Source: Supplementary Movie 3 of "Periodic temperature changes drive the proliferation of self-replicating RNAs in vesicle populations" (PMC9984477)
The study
The authors encapsulate catalytic RNAs in giant unilamellar vesicles (GUVs) made of the phospholipid POPC, as model protocells, and test what cycles of freezing and thawing do to the vesicles, their contents and the RNA reactions. There are no living cells.

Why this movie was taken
It is one of three time-lapses following GUVs on the microscope stage during freeze-thawing. The vesicles were filled with 900 mM sucrose and 3 µM Alexa Fluor 568 NHS ester, in 900 mM glucose. Red is the membrane lipid dye Atto 647N-DOPE. Blue is presumably the Alexa dye, but the caption does not say so. The companion movie's caption identifies dark, non-fluorescent background as ice crystals. Samples were frozen with liquid nitrogen poured into neighbouring wells and thawed at room temperature. Single confocal view, dry 40× objective, typically 1 s intervals; the printed clock runs from 153 s to 204 s. The moment of freezing is not included. Scale bar length not given in the text available.

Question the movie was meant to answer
What happens to the position, shape and size of GUVs in a sample undergoing freeze-thaw?

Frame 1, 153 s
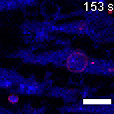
Each vesicle is a protocell stripped to its essentials: a fluid POPC bilayer, marked by Atto 647N-DOPE, closed around a sucrose solution with glucose outside. The bilayer lets water through but largely holds back sugars and, when intact, charged RNA. Freezing tests that barrier. Growing ice takes up almost pure water, so solutes, RNA and vesicles are pushed into shrinking liquid channels; the rising sugar concentration there should draw water out of vesicles, while crystals can press on membranes. The movie asks whether GUVs survive this, and whether they move, deform or change size.

The sample is now partly frozen. Elongated dark regions, probably ice, alternate with bands holding the dye (presumably Alexa 568), as expected if ice excludes solute. A large GUV sits in one such band, its membrane still a nearly round, continuous ring, so it is neither collapsed nor visibly crushed. Its lumen is about as bright as the band around it, so dye has leaked out, or free dye has been concentrated outside; one frame cannot say which. A much smaller GUV beside a dark region keeps a brighter lumen, suggesting it has retained contents. Compact membrane-dye spots may be small vesicles or lipid debris. Whether the ice is growing or melting is not yet clear.

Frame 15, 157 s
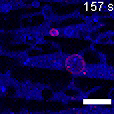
The large GUV holds its barrier shape within its liquid channel: its membrane stays a closed, nearly round ring, with no flattening against the ice and no collapse. It shifts slightly, and its channel and the neighbouring ice shift the same way, so the vesicle is probably carried with the partly frozen matrix (or the stage drifts) rather than swimming through it. The ring ends only slightly narrower, too little to claim osmotic water loss.

The small GUVs suggest that the sample is also moving through the optical section. One beside the ice goes from ring to dim membrane patch and then fades within about 2 s, while another in an upper channel goes from patch to ring around a dye-containing lumen. That is how a sphere looks cut at its cap or its middle, so neither lysis nor formation is needed.

Ice outlines change too, but for the same reason this does not establish growth or melting. The large GUV's lumen still roughly matches its surroundings, leaving leakage unresolved.

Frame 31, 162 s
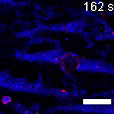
The large GUV's interior loses dye before the ice around it rearranges, probably because ice is forming inside it or pushing into it. Dark patches break up the lumen at 160–161 s, while the sample is still nearly steady. By 162 s the lumen is less than half as bright as the liquid on either side, although its ring, now dim and patchy, keeps almost the same diameter. Osmotic shrinkage should concentrate trapped dye, and free exchange would match the lumen to the bright channel, so both explain this poorly. Ice excludes dye and fits the patches best; in a companion movie of this study, dark bands cross the remains of a GUV as ice breaks it open. Membrane rupture is not shown here.

Between 161 and 162 s the whole field changes at once: fine liquid connections darken and the remaining channels become narrower and brighter. A jump in optical depth contributes. The small GUV in the upper channel vanishes, while one reappears beside the ice where the GUV that faded at 153–155 s should now lie after drift. It is probably the same vesicle, never lysed and still holding its contents. If the depth is again close to that at 153 s, the channel liquid has brightened by about a third since then, as continued ice growth would do by concentrating dye.

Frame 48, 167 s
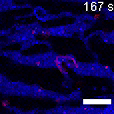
The large GUV loses its round shape and its leading side starts along the liquid channel, while its trailing side stays with the ice. Over these 5 s the leading edge gains roughly a fifth of a vesicle diameter on the drifting ice; the trailing edge does not. Membrane-dye particles just ahead travel the same way several times faster, so liquid is flowing along the channel and probably pushes or drags the vesicle with it. In models of freezing sugar solutions, expansion of water into ice drives such flow through gaps between crystals (PMC6401895), though pressure from moving ice could also contribute.

The fluid bilayer bends to fit: its membrane brightens by 163 s, then becomes flat-topped and angular, tapering below. By 167 s the outline is open on the lower side, where a dark wedge inside meets the ice. The wedge is probably ice pressing on or entering the vesicle, but a gap in one section does not prove rupture.

Dye is visible again in part of the lumen from 163–164 s, away from the wedge, so the darkening was local rather than a complete loss of contents. The liquid channels broaden somewhat and reconnect, from partial melting or a small depth change. A round dye rim without membrane signal may outline a dye-free droplet: similar dark round bodies are present in a companion movie before any ice forms. The small GUV's lumen fades to a membrane patch, as a focus change would produce.

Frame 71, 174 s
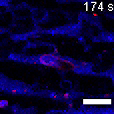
The large GUV is being drawn along its liquid channel by its leading side, while its trailing side stays pinned at the ice. From 167 to 174 s the leading edge gains a further half or more of a vesicle diameter on the ice; the trailing edge moves no more than the ice itself. Particles ahead still run the same way at 168–169 s, so flowing liquid probably carries the vesicle forward while ice occupying its rear holds it back.

The contents move with the front. From 168 s dye collects in the half away from the dark wedge. By 171–172 s this half is a rounded, membrane-bound lobe, brighter than the surrounding liquid, beside a dark compartment with a membrane arc along its upper and outer edge. By 174 s the pair is longer and flatter. Dye-poor ice would explain the dark side, though whether it lies inside the bilayer or presses in from outside is unclear. The brighter lobe suggests that its membrane is closed and holding dye.

Lipid bilayers stretch only a few percent before rupturing, so elongation needs spare membrane, perhaps released by water loss or drawn from outside this section. A small membrane tag also appears in a thin liquid vein above the dye-filled lobe. The channels narrow again, so the brief widening before this was not sustained melting. At the field's edge, the small GUV beside the ice again shows a bright lumen.

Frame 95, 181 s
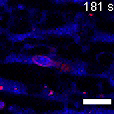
The large GUV has moved its contents into its leading end and leaves mostly membrane behind at the ice. The dye-filled body lengthens into a spindle along its channel, with a nearly continuous outline. Its far tip gains a little more on the drifting ice, far less than before 174 s, so the forward run is slowing; the rear still moves only with the ice.

The body's lumen stays brighter than the liquid ahead and behind, by about a fifth at 174 s and nearer a half at 181 s. That favours a closed barrier holding trapped dye, perhaps concentrated by water loss, although a channel thinner than the optical section could also look dim. The original match between lumen and surroundings therefore does not mean that dye is passing freely now.

Behind the body, the membrane arc gives way within about a second to diffuse, patchy Atto 647N-DOPE signal; the arc returns briefly at 179 s, so this is not a lasting breakdown. It could be folded, flattened bilayer squeezed by ice, seen edge-on or face-on as depth shifts. A faint membrane taper still joins it to the body, so this is uneven partition of contents within a stretched vesicle, with no separation seen.

The liquid channels are now about as narrow as at any time so far, so net melting has not begun in this view.

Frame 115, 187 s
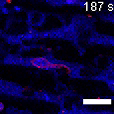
The large GUV now looks like one deformed vesicle with a dye-filled body and a membrane tail bent around ice, which weakens the two-vesicle reading. By 187 s a nearly continuous Atto 647N-DOPE strand runs from the body along the channel and hooks over a dark, ice-like edge. Its bilayer has probably been squeezed into a narrow neck or collapsed double sheet, though contact between separate membranes could look similar here. The tail tip drifts with the ice, so it is still held there.

The tail alternates between a diffuse patch (182 and 184 s) and a sharp arc (183 s and from 185 s), while the body blurs at 183 and 186 s. A round dye rim in an upper channel also brightens and fades, so optical depth is probably shifting. The earlier arc-to-patch change was therefore probably the same draped membrane seen edge-on, then face-on, rather than real compaction.

The body's lumen dips toward the channel's brightness when it blurs at 183 s, then recovers, ending about half again as bright as the liquid around it. This keeps trapped dye the better reading: liquid-phase dye lies close by, yet the difference persists. It does not exclude leakage before the body closed or a slow leak now. The edge GUV keeps its bright lumen. Neither rupture nor sustained melting is established.

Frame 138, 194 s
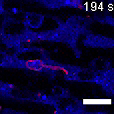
The large GUV is sorting itself into a rounder, dye-filled body and a thin membrane tail. Through 190 s the sloping shoulder between them disappears; by 191–192 s the body is a compact oval with a nearly continuous Atto 647N-DOPE outline, and the tail takes up more of the vesicle's length. A fluid bilayer would do this if membrane tension, probably with little compression from the ice, gathers the contents into the body and leaves excess membrane as a tether or collapsed sheet. A changing section may sharpen the boundary.

The tail stays attached and hooked at the ice edge, so division is not seen. Body and hook both move with the drifting ice, so the vesicle is stretched between a front that has stopped advancing and an anchored rear.

The lumen stays about one and a half times as bright as the channel, or more, throughout. A difference this steady supports an intact barrier holding dye in the body, although the movie cannot say how much was lost before it closed. Membrane-dye specks in the upper channel appear in unrelated places from one second to the next, so they cannot be followed as one particle. The upper channels look somewhat broader, hinting at melting or recrystallisation. The edge GUV mostly drifts out of view, with no sign that it lysed.

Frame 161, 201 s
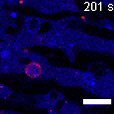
The large GUV pulls its tail forward into its body and becomes round again, which fits the bilayer relaxing once ice stops holding it. The tail tip leaves its hooked position and gathers into a bright knob of Atto 647N-DOPE at 195–196 s. Retraction then covers about a vesicle diameter in 2 s: only a stub remains at 197 s, and by 198 s the outline is a round ring. Membrane tension and resistance to bending favour this shape, while bilayer fluidity lets tail lipid flow back into the body. The progressive shortening argues against simple focus loss, no detached fragment is seen, and this strongly supports one continuous vesicle. The released rear completes the GUV's passage: since 162 s the whole vesicle has moved about one of its starting diameters along the channel relative to the ice.

The GUV looks patchy at 199 s but is a ring again by 201 s, more like a focus change than rupture.

Liquid channels broaden and merge as neighbouring dark regions shrink, and the liquid dims, as meltwater diluting the dye would do. Melting is therefore the best explanation. Dilution outside could also draw water into the GUV, though swelling is not established. Its lumen stays about a fifth or more brighter than the channel, so the recoil did not let the trapped dye equilibrate.

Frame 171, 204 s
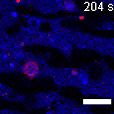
The large GUV stays round once free of the ice, consistent with its membrane resealing or never having lost continuity; these frames cannot tell which. Its Atto 647N-DOPE ring is sharp at 202–203 s, then becomes a smaller, filled disc at 204 s. That change fits a section nearer the cap, as does a small GUV visible at 201 and 204 s but not between. The sharp ring is the fairer measure of size: it is about a quarter narrower than the sharp ring at 154–155 s, so the vesicle has probably shrunk, although one section cannot prove that both cuts pass through the middle.

A membrane-dye particle near the GUV moves steadily away from it, beyond the shared drift, showing that the liquid is mobile through flow or diffusion. The dark ice bands shrink through 203 s, fitting continued melting, but depth also shifts as outlines sharpen and the bands look larger again at 204 s. Thawing is incomplete.

Two dye rims without membrane signal sharpen at 202–203 s, brighter than the liquid around them; one has a dye-containing interior. Dye may collect at the surface of a bubble, droplet or poorly labelled vesicle; a companion movie shows dye-free round bodies before any ice forms. The GUV's lumen remains about a quarter to two-fifths brighter than the channel, whereas the two matched at 154 s. Its barrier therefore still holds some dye, without proving that it kept all its contents.

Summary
The GUV is a fluid, water-permeable POPC bilayer around sugar solution. Growing ice excludes solutes and confines vesicles to liquid channels, where crystals can deform them. At 153 s the sample is already partly frozen, and the large GUV is nearly round. Its lumen darkens at 160–162 s, probably from ice in or against it. From 162 s the vesicle passes along its channel: its leading side advances with its contents, probably carried by flowing liquid, while its rear stays pinned at the ice. It becomes angular by 167 s, two-lobed by 174 s, and by 181–194 s a dye-filled body drawing out a thin tail hooked at an ice edge. The tail retracts at 196–198 s, leaving a round vesicle while channels broaden and dim, as expected from melting. From about 169 s the body usually holds more dye than the liquid around it. Ice remains at 204 s. Earlier leakage and transient rupture are unresolved.

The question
Position: GUVs drift with the partly frozen sample, perhaps including stage drift, but the large GUV also moves about one starting diameter along its channel relative to the ice (162–198 s). Most of the front's advance occurs by about 176 s; the rear follows at 196–198 s. Shape: the GUV goes from round to angular, spindle-shaped and tailed, then round again, so severe deformation can be reversible. Size: sharp rings at 202–203 s are about a quarter narrower than at 154–155 s, so passage through the channel probably leaves a smaller vesicle; if both cut the middle, volume has roughly halved. A single section cannot confirm this. Freezing itself and complete thawing are missing, and only one large GUV is followed throughout.

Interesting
First, the front advances before the rear, and the tail snaps forward in about 2 s without a visible fragment. Ice may anchor one end while flow carries the other, so apparent division need not produce daughters. I am confident of the movement, less so of the flow as its cause. Fast 3D imaging with tracer beads in the channels, and photobleaching the tail to test lipid continuity, would help.

Second, the smaller final ring is brighter, and its summed membrane signal is no lower than at the start. Spare bilayer may be stored in unresolved folds: POPC GUVs losing water do fold membrane inward (PMC10859933). Confidence is low because focus changes ring brightness. Z-stacks of total membrane signal would test this.

Third, the lumen matched the liquid at 154 s but exceeded it later, while the vesicle probably lost volume without a lasting gain in absolute lumen brightness. Some contents may therefore have escaped before or during the squeeze, after which the barrier held the rest. Transient permeability during thawing has been proposed for other freeze-thawed GUVs (reviewed in PMC13737446). Confidence is low; a second dye added outside, and its entry followed over time, would show when the membrane leaks.

